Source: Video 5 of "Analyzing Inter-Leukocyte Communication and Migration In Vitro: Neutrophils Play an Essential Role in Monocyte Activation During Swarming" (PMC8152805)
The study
The authors isolate white blood cells from human donor blood, place them on fibronectin-coated glass stamped with an array of spots of killed-bacteria particles (Staphylococcus aureus bioparticles) that mimic sites of infection, and film how different cell types behave, alone or together.

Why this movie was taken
It is the mixed condition, with neutrophils and monocytes from the same donor added together; companion movies show each cell type alone. Neutrophils are green (CellTracker Green, cytoplasmic dye), monocytes magenta (CellTracker Deep Red, cytoplasmic dye) and S. aureus bioparticles yellow (Alexa Fluor 594). Bioparticle spots are about 30 µm wide and 500 µm apart, so one is in view, at lower right. Single panel, fluorescence time-lapse at 37°C and 5% CO2. The stated acquisition time is 0 to 3 h; no clock is printed and the frame interval of this file is not stated (159 frames, so about 68 s if evenly spaced). Scale bar 30 µm.

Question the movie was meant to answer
When both cell types are present, how does each move over time, and how does each behave relative to the bioparticle spot?

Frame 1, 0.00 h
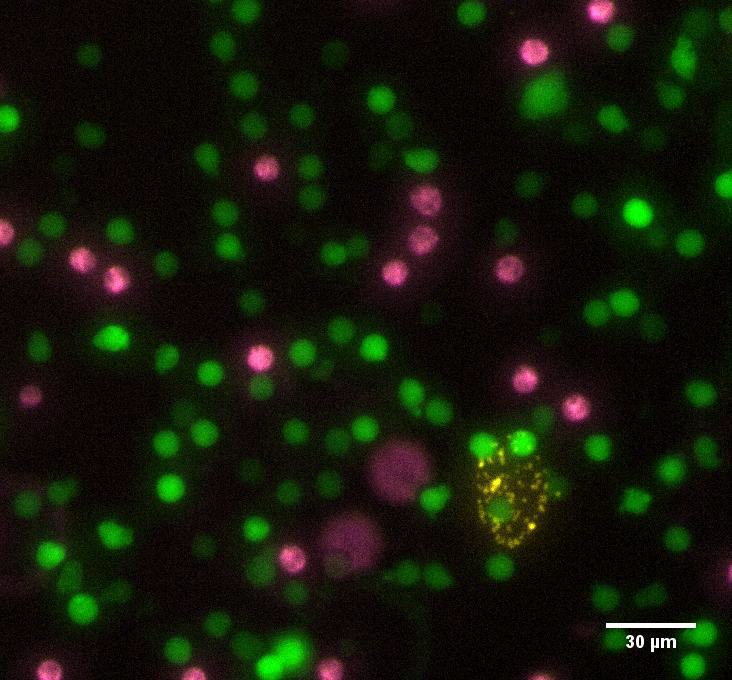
Human neutrophils and monocytes from one donor have been placed together on fibronectin, which their integrins can grip, around a patch of killed *S. aureus* particles standing in for a small infection site. Killed bacteria cannot divide or flee, so any loss or rearrangement of the patch should come mainly from the leukocytes. In other work, neutrophils that engage such particles engulf them and release attractants such as leukotriene B4 and CXCL8, which recruit more neutrophils into a swarm; neutrophil products can also draw in monocytes, usually more slowly. The mixed culture tests whether each type moves and homes to the target when the other is present.

At this point the system looks newly settled and largely unpolarised. Most neutrophils are round and scattered, though a few have irregular outlines or small protrusions, suggesting that spreading has begun. The fewer monocytes are compact and round, and none is on the patch. Two large, faint monocyte-dye discs are probably cells still above the focal plane. The particles still fill the patch as scattered puncta. A few neutrophils touch or overlie it, and two at its edge coincide with particles, so early uptake is possible, but a still image cannot separate that from overlap or chance landing.

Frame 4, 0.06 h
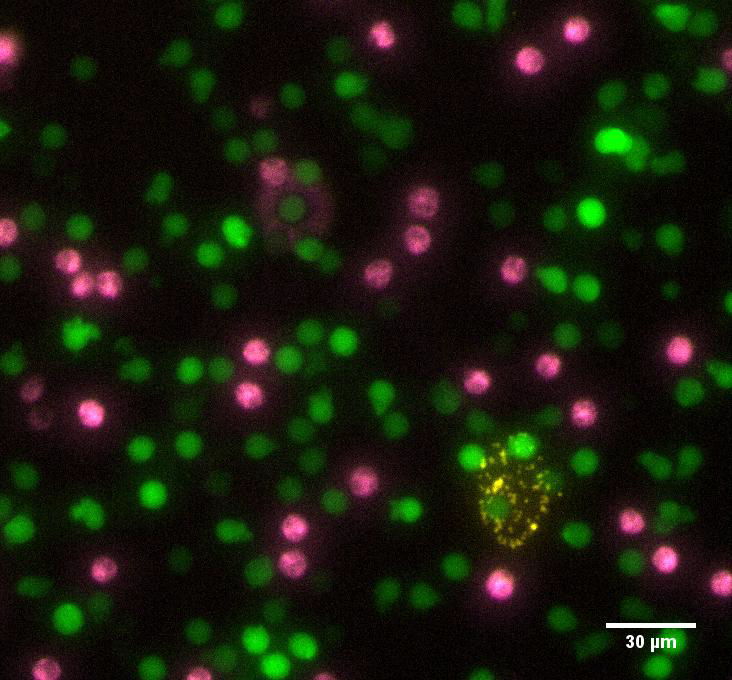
The culture is still settling, and monocytes are the clearest arrivals. The two faint discs resolved into compact monocytes within about a minute, supporting the idea that they were sinking into focus. Several more have since appeared, including one just below the patch, and a blurred ring suggests another is still descending. That monocyte appeared already beside the particles and then edged slightly away, so it probably landed there by chance rather than homing.

Many neutrophils now have lobed or tapered outlines, consistent with actin-driven spreading. Yet many away from the patch shift 5–15 µm in largely the same direction, passing alongside it rather than converging. Residual fluid flow carrying loosely attached cells probably contributes. Several monocytes barely move, suggesting firmer adhesion, although they remain round.

Neutrophils on the patch also largely stay put, perhaps held by particle contact. One at its upper edge keeps puncta over its body, consistent with binding or uptake, but the patch is essentially intact and no swarm has formed.

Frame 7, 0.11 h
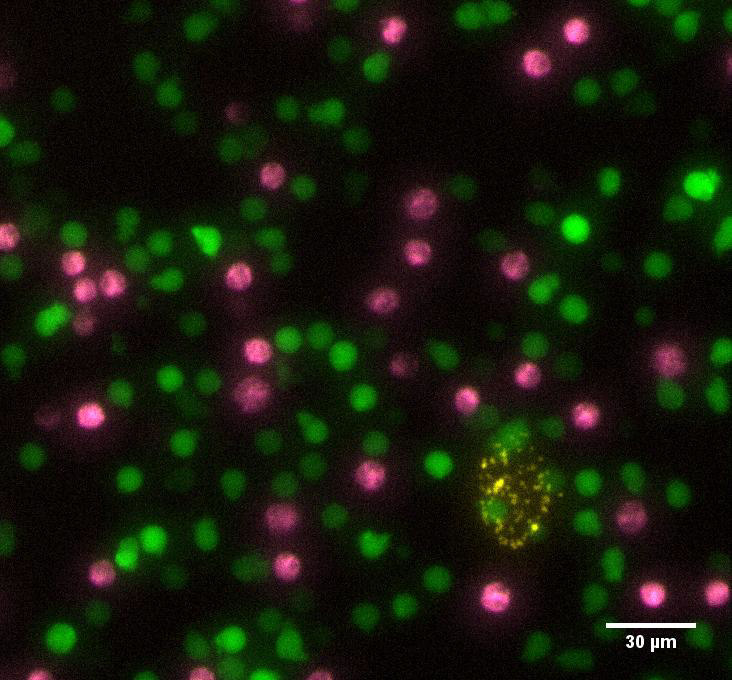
Some monocytes are now starting to spread on the fibronectin. At least four, including one to the right of the patch, have become broader and dimmer, as expected when integrin-anchored cells flatten and their cytoplasmic dye occupies a thinner layer. Their internal texture stays visible, so defocus alone is less likely. One drifted slightly, broadened, then nearly stopped, fitting adhesion taking hold. Other monocytes stay compact, and some slide about 5–12 µm. The blurred ring has resolved into a settled monocyte, and another has since landed.

Neutrophils keep changing outline, yet many still shift in the shared direction, as do several monocytes. Even the two monocytes moving closer to the upper patch match this drift, so it is not evidence of homing.

At the patch, the upper-edge neutrophil rounds up, then becomes broad and dim over the particles, probably spreading on them. Another detaches from the left edge, so particle contact does not hold every neutrophil, as I had suggested. The patch remains intact, with no swarm.

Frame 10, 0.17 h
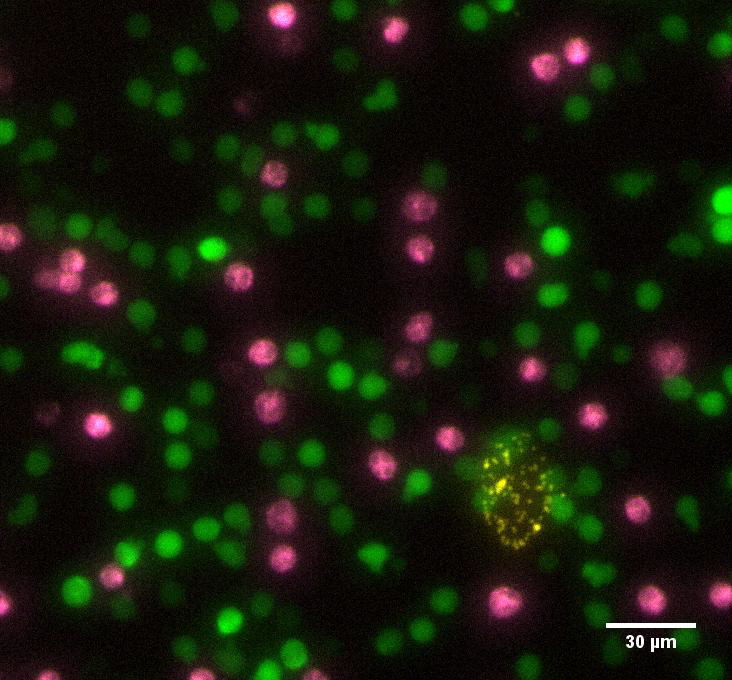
Neutrophils are beginning to crawl as individuals. Their paths now diverge: some near the patch approach it while others keep going away, so shared drift explains less of the motion than before. They also keep changing outline as they go, as expected from actin-driven motility.

To the right of the patch, two neutrophils seem to move about 10 µm toward it in the last minute, and one reaches its edge. On the left, another slides along the margin while a neighbour moves away. This could be the first local attraction, but so few steps also fit random search. The upper-edge neutrophil remains broad and dim over the particles, with puncta within its outline, consistent with binding and perhaps early uptake. The patch persists, without a swarm.

One monocyte jumps about 13 µm to the patch's upper left, then stops short of it; such a burst suggests slipping and re-adhesion more than steady chemotaxis. The monocyte right of the patch is compact and bright again, so the flattening I inferred was either reversible or partly a focus effect.

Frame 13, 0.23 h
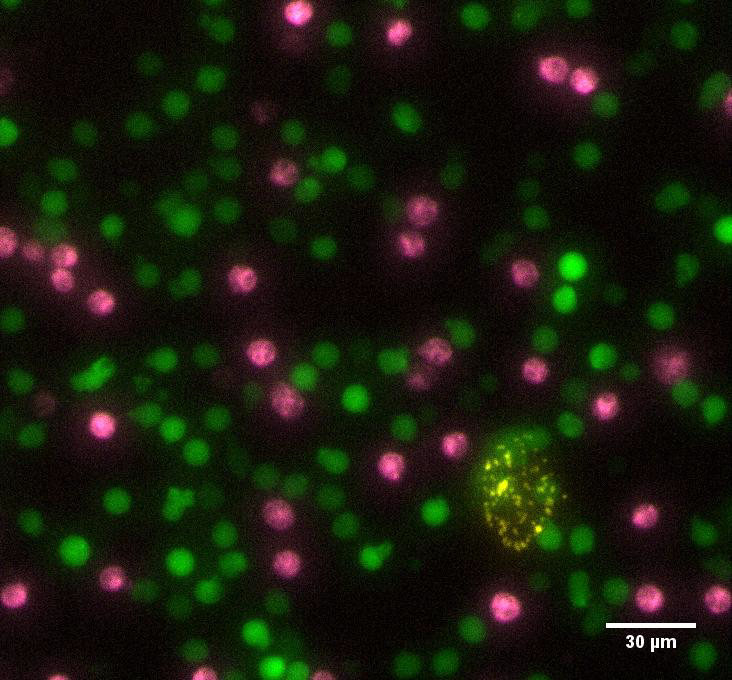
Neutrophils now clearly migrate, but the patch does not yet dominate their direction. In the lower left, one travels about 13 µm over roughly 4 min while a close neighbour moves about 7 µm the opposite way, which shared flow cannot explain. Even so, the population has taken up a new common heading, different from the first drift, at about 1 µm/min. Cells above and left of the patch are carried toward it while those below and right of it tend to move away, so residual flow or a common bias fits better than homing. Others alternate between rounded and elongated or lobed forms, consistent with repeated cycles of actin protrusion and retraction.

At the patch, a neutrophil slides about 10 µm along the right margin and remains in contact, with a neighbour close by, but another on that side moves off. This weakens my hint of early attraction; contact-dependent retention fits better. The upper patch keeps its broad, dim neutrophil signal, and the distinct round cell at the left edge has merged into it, probably by spreading over the particles. The puncta stay in place, so there is no evident clearance or swarm.

Monocytes near the patch shift only about 2–6 µm, one of them away, and none climbs onto it.

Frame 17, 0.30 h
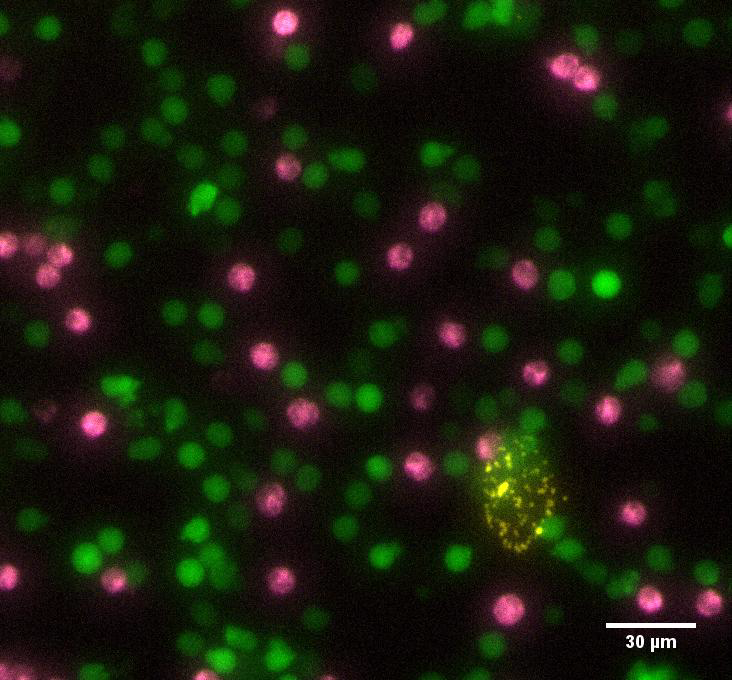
A monocyte has now made contact with the particle patch. It is probably the cell that stopped short of the upper left edge earlier. It moves about 11 µm toward the patch over roughly 4 min, then slows almost to a stop as it overlaps the outer puncta and dims, consistent with adhesion and the start of spreading on the particles. Uptake is not yet visible. This weakens my earlier reading of its motion as mere slipping.

A second monocyte behind it shifts about 9 µm the same way, so local attraction is possible, perhaps by neutrophil products. However, other monocytes move off in different directions, including one leaving the area above the patch, so random crawling with capture on contact remains plausible.

Neutrophils keep exploring: some gather at the upper edge, and one stays at the lower right margin while its neighbour moves closer. The puncta hold their arrangement, so there is still no swarm or evident clearance.

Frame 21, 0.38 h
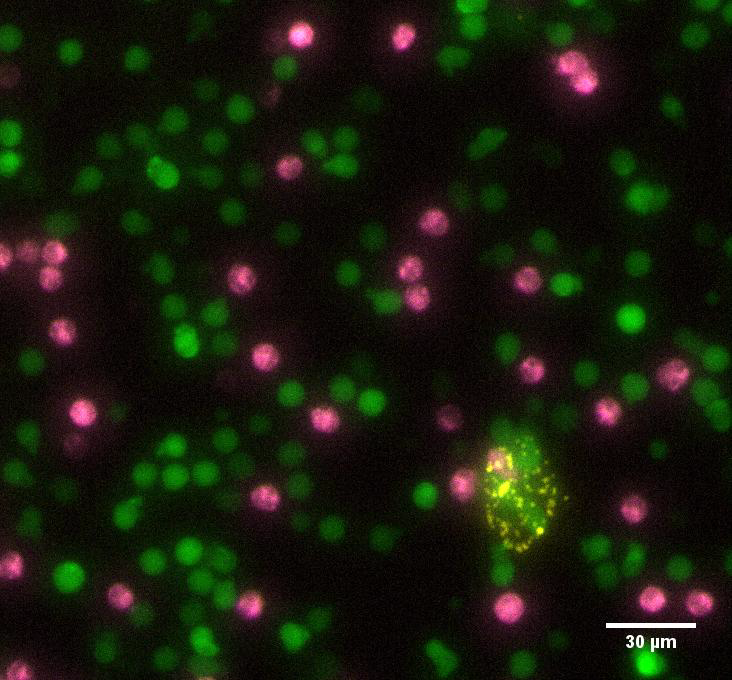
Monocytes now show the clearest sign of homing to the patch. The one touching its upper-left edge moves about 7 µm further in, so its earlier slowing was a pause and not a final stop. Particles now fringe and overlie its body, consistent with binding, though uptake is not resolved. The monocyte behind it advances steadily, about 16 µm over roughly 4–5 min, and reaches the left margin. A third, dimmer one moves about 11 µm closer.

These persistent approaches from one side fit local chemotaxis better than random capture, perhaps toward attractants from neutrophils on the particles or signals from the first monocyte. The pull is weak or short-ranged: another monocyte moves about 16 µm away to join a neighbour, and those to the right and just below the patch barely shift.

Neutrophils also accumulate modestly. Their signal extends further over the particles, and one crawls about 15 µm to the lower edge. Elsewhere they keep exploring and changing shape. Most particles stay in place, so there is no swarm.

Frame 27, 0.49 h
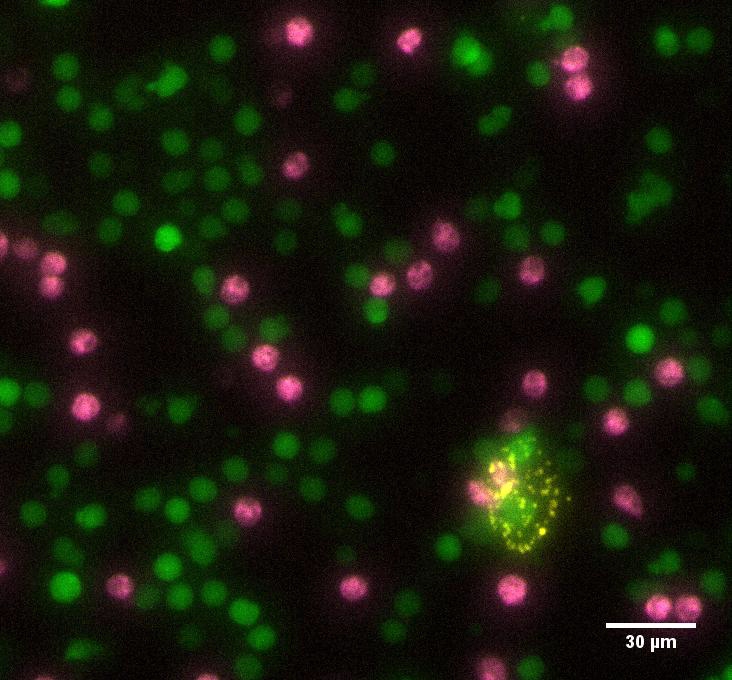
Monocytes are now accumulating on the patch. The leading cell stays among the particles with puncta ringing its body, and the second moves about 6 µm from the left margin onto the particle edge until the two nearly touch. The third, dimmer one crawls about 20 µm to the upper rim, roughly 3 µm/min, a plausible speed for actin-driven crawling. Three arrivals strengthen the case for short-range attraction. The puncta keep their original arrangement, so nothing shows that these cells have gathered or carried off particles; denser-looking signal around them comes with cell overlap.

The attraction still does not reach all monocytes. One crawls about 16 µm away toward a neighbour, and another is displaced about 25 µm in one minute before slowing, more like sliding of a weakly attached cell than migration. To the right, a monocyte becomes tapered, suggesting polarisation.

Neutrophils are building up on the particles alongside the monocytes. The one at the lower edge moves onto them and merges with the spread signal there, and neutrophil dye over the patch rises by about a third, while a cell on the left travels past without joining. These cells arrive singly, with no swarm.

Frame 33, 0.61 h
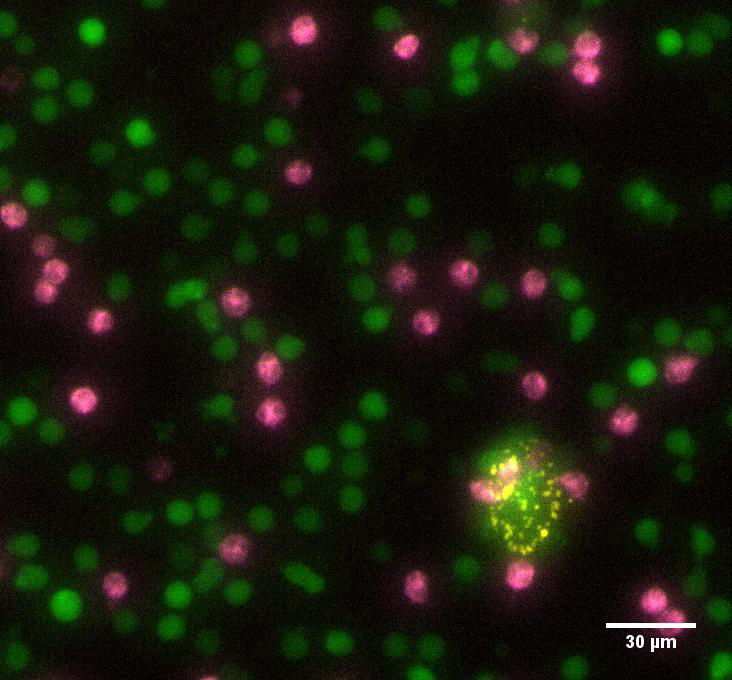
Monocytes now converge on the patch from several sides, which favours local chemotaxis over shared drift. The monocyte on the right, which tapered earlier, travels about 17 µm to the patch margin, mostly over 4 min, then nearly stops on contact. This supports the earlier reading of polarisation followed by directed crawling. The monocyte below the patch, long stationary, moves about 5 µm onto the lower rim. Another from the lower left advances steadily by about 21 µm, at roughly 3 µm/min, so the attraction may reach farther than I suggested. The dim monocyte at the upper rim moves onto the particles, where its dye stays faint, as in a spread cell or one lying under or over neutrophils.

The response is still selective: the monocyte just above the patch stays put, and one farther left moves away.

The first two monocytes remain among dense puncta, consistent with binding or uptake. Neutrophil signal spreads more evenly over the patch, but nearby neutrophils do not stream in. Attractants from engaged neutrophils or monocytes could therefore be recruiting mainly monocytes.

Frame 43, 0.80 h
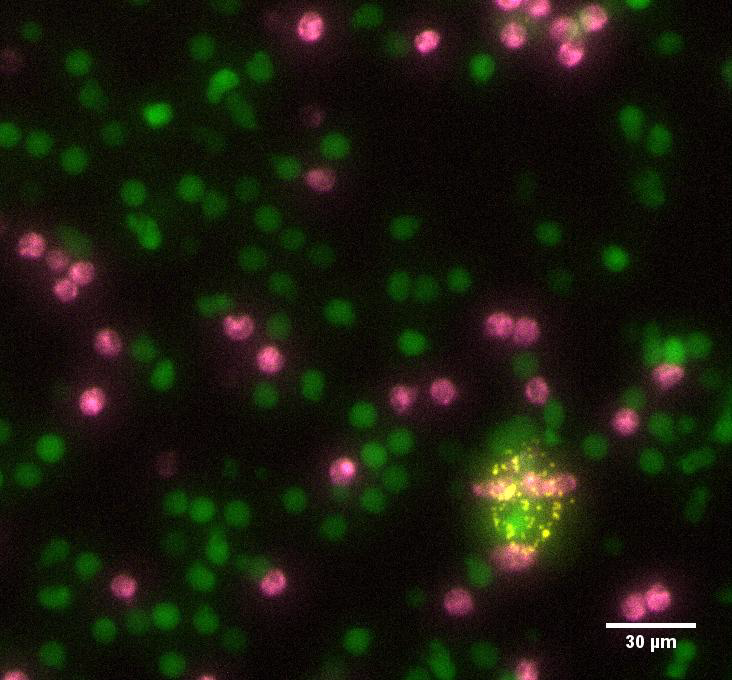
Monocytes are now being drawn in from farther away, while those on the patch spread across it. Left of the patch, one crawls steadily about 30 µm toward it in 11 min, and two above left close in by about 20–30 µm; two directly above also approach. Their different paths, while some neighbours stay put, favour chemotaxis toward an attractant gradient. One from farther left turns away, so not all respond.

The lower-rim monocyte briefly trails a thin tail pointing away from the particles, a sign of front–rear polarity, then broadens and dims as it spreads. Others form a band across the patch, but the puncta beneath and around them keep their original pattern, so these cells are spreading over fixed particles, with no visible pulling or removal.

Neutrophils farther out now begin to converge too, though more slowly. Those above and left of the patch close in at about 0.5 µm/min on average, and the fewer cells below and right of it also edge inward, which one shared drift cannot produce. Signal over the particles has not yet increased, and there is no swarm. Monocytes also gather around neutrophil signal far above the patch, suggesting that cell–cell cues or unseen particles attract them too.

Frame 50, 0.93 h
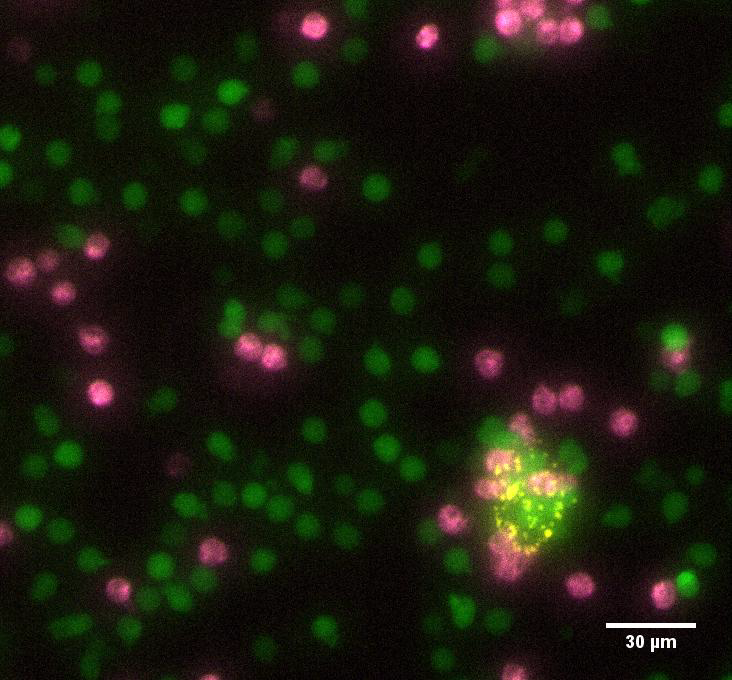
Monocyte recruitment to the patch is now speeding up, and neutrophils begin to collect at its margin. Two monocytes from the upper left travel about 30–40 µm in 8 min along nearly the same route: the first moves in among the particles, and the second reaches the neutrophil-rich upper edge. One from the left covers about 40 µm and stops just short of the margin. At roughly 4–5 µm/min, these outpace earlier arrivals, fitting a steeper attractant gradient, perhaps amplified by cells already there.

Another monocyte joins the lower rim within about 4 min, merging with the spread cell, and one of the lower-right pair turns toward the patch while its partner stays beside a neutrophil. Two monocytes above pause side by side, and one farther left retreats, so responsiveness still varies.

Neutrophils keep drifting inward from above and left at about 0.6 µm/min, and their signal around the patch margin rises by about 40%. Individual fates differ: one touches the left margin but leaves, while others reach the right side, where neutrophil signal spreads over the particles. Monocytes obscure more puncta, so clearance cannot be judged.

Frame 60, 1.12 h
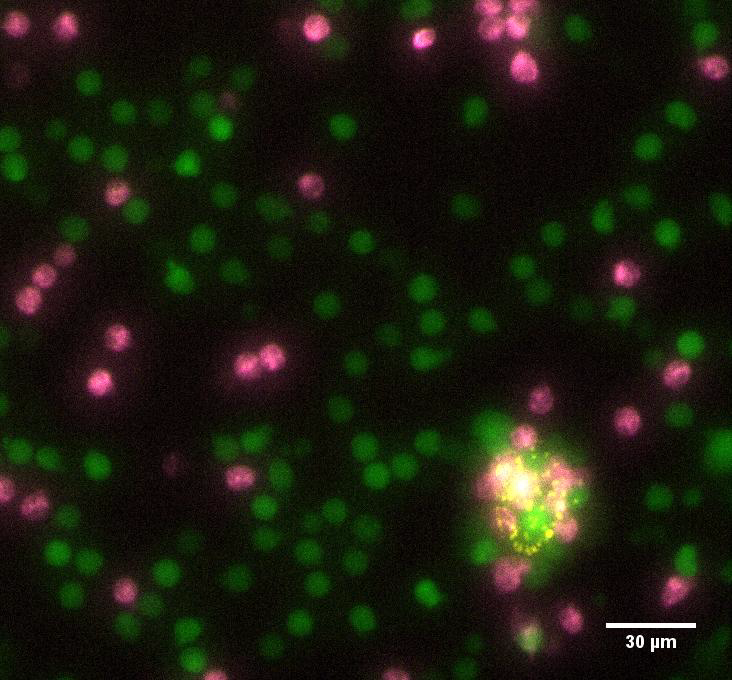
Monocytes keep homing to the patch and are now packing together over the particles. The one waiting at the left margin joins within about 2 min. Others then arrive from separate directions: one from above right (about 22 µm, mostly in 6 min), one from below right (about 19 µm), and one that passes a stationary neighbour to reach the upper edge. Another newcomer from the upper right closes in by about 30 µm. These converging paths strengthen the case for chemotaxis, although the monocyte right of the patch and the distant central pair barely move.

A bright mass appears abruptly where these monocytes pile onto neutrophils already over the particles. The two dyes add up there, so this marks stacked cells and does not show particles being gathered. The puncta that remain visible, including those along the lower rim, still lie in their original places. Phagocytosis is likely for cells in such close contact but is not resolved.

Neutrophils are converging as well: those farther out close in at about 0.5 µm/min, far more running toward the patch than away, and one merges into its upper-left edge. Neutrophil signal at the margin grows by about a third. Monocytes still arrive faster and dominate the cluster's growth.

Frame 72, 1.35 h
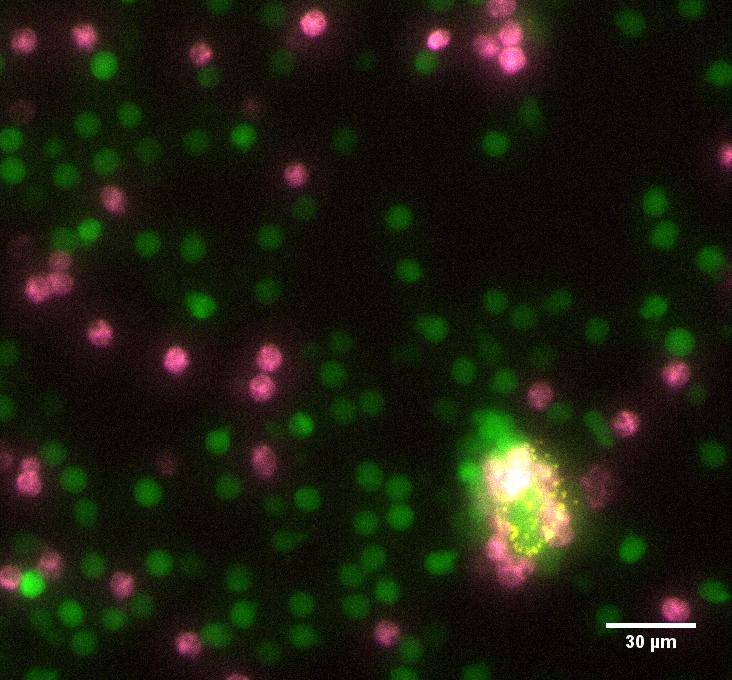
Monocyte homing continues in a burst from below and then slackens. Two monocytes crawl up about 25 µm to the lower rim in some 7 min (3–4 µm/min), and the cluster there tightens as their outlines merge. After that, no further monocyte clearly joins.

Nearby responsiveness is uneven: the monocytes just above and to the upper right of the patch hardly move, while one farther up on the right travels about 28 µm, mostly sideways, and ends farther away. On the left, one advances about 25 µm, but its path bends toward a monocyte pair, so contact with neighbours may compete with the patch as a cue. The attractant may be weakening, or these cells may be less sensitive or firmly attached.

A monocyte on the right edge shifts outward and becomes a broad, dim disc, from spreading or lifting out of focus, so capture may be reversible. Neutrophils meanwhile continue to close in from above and left at about 0.4 µm/min; their signal around the margin rises by about 40% and thickens along the upper-left edge, the beginning of a collar. The brightest area is where monocytes and neutrophils overlap, and visible puncta on the right and lower rim stay in their original places.

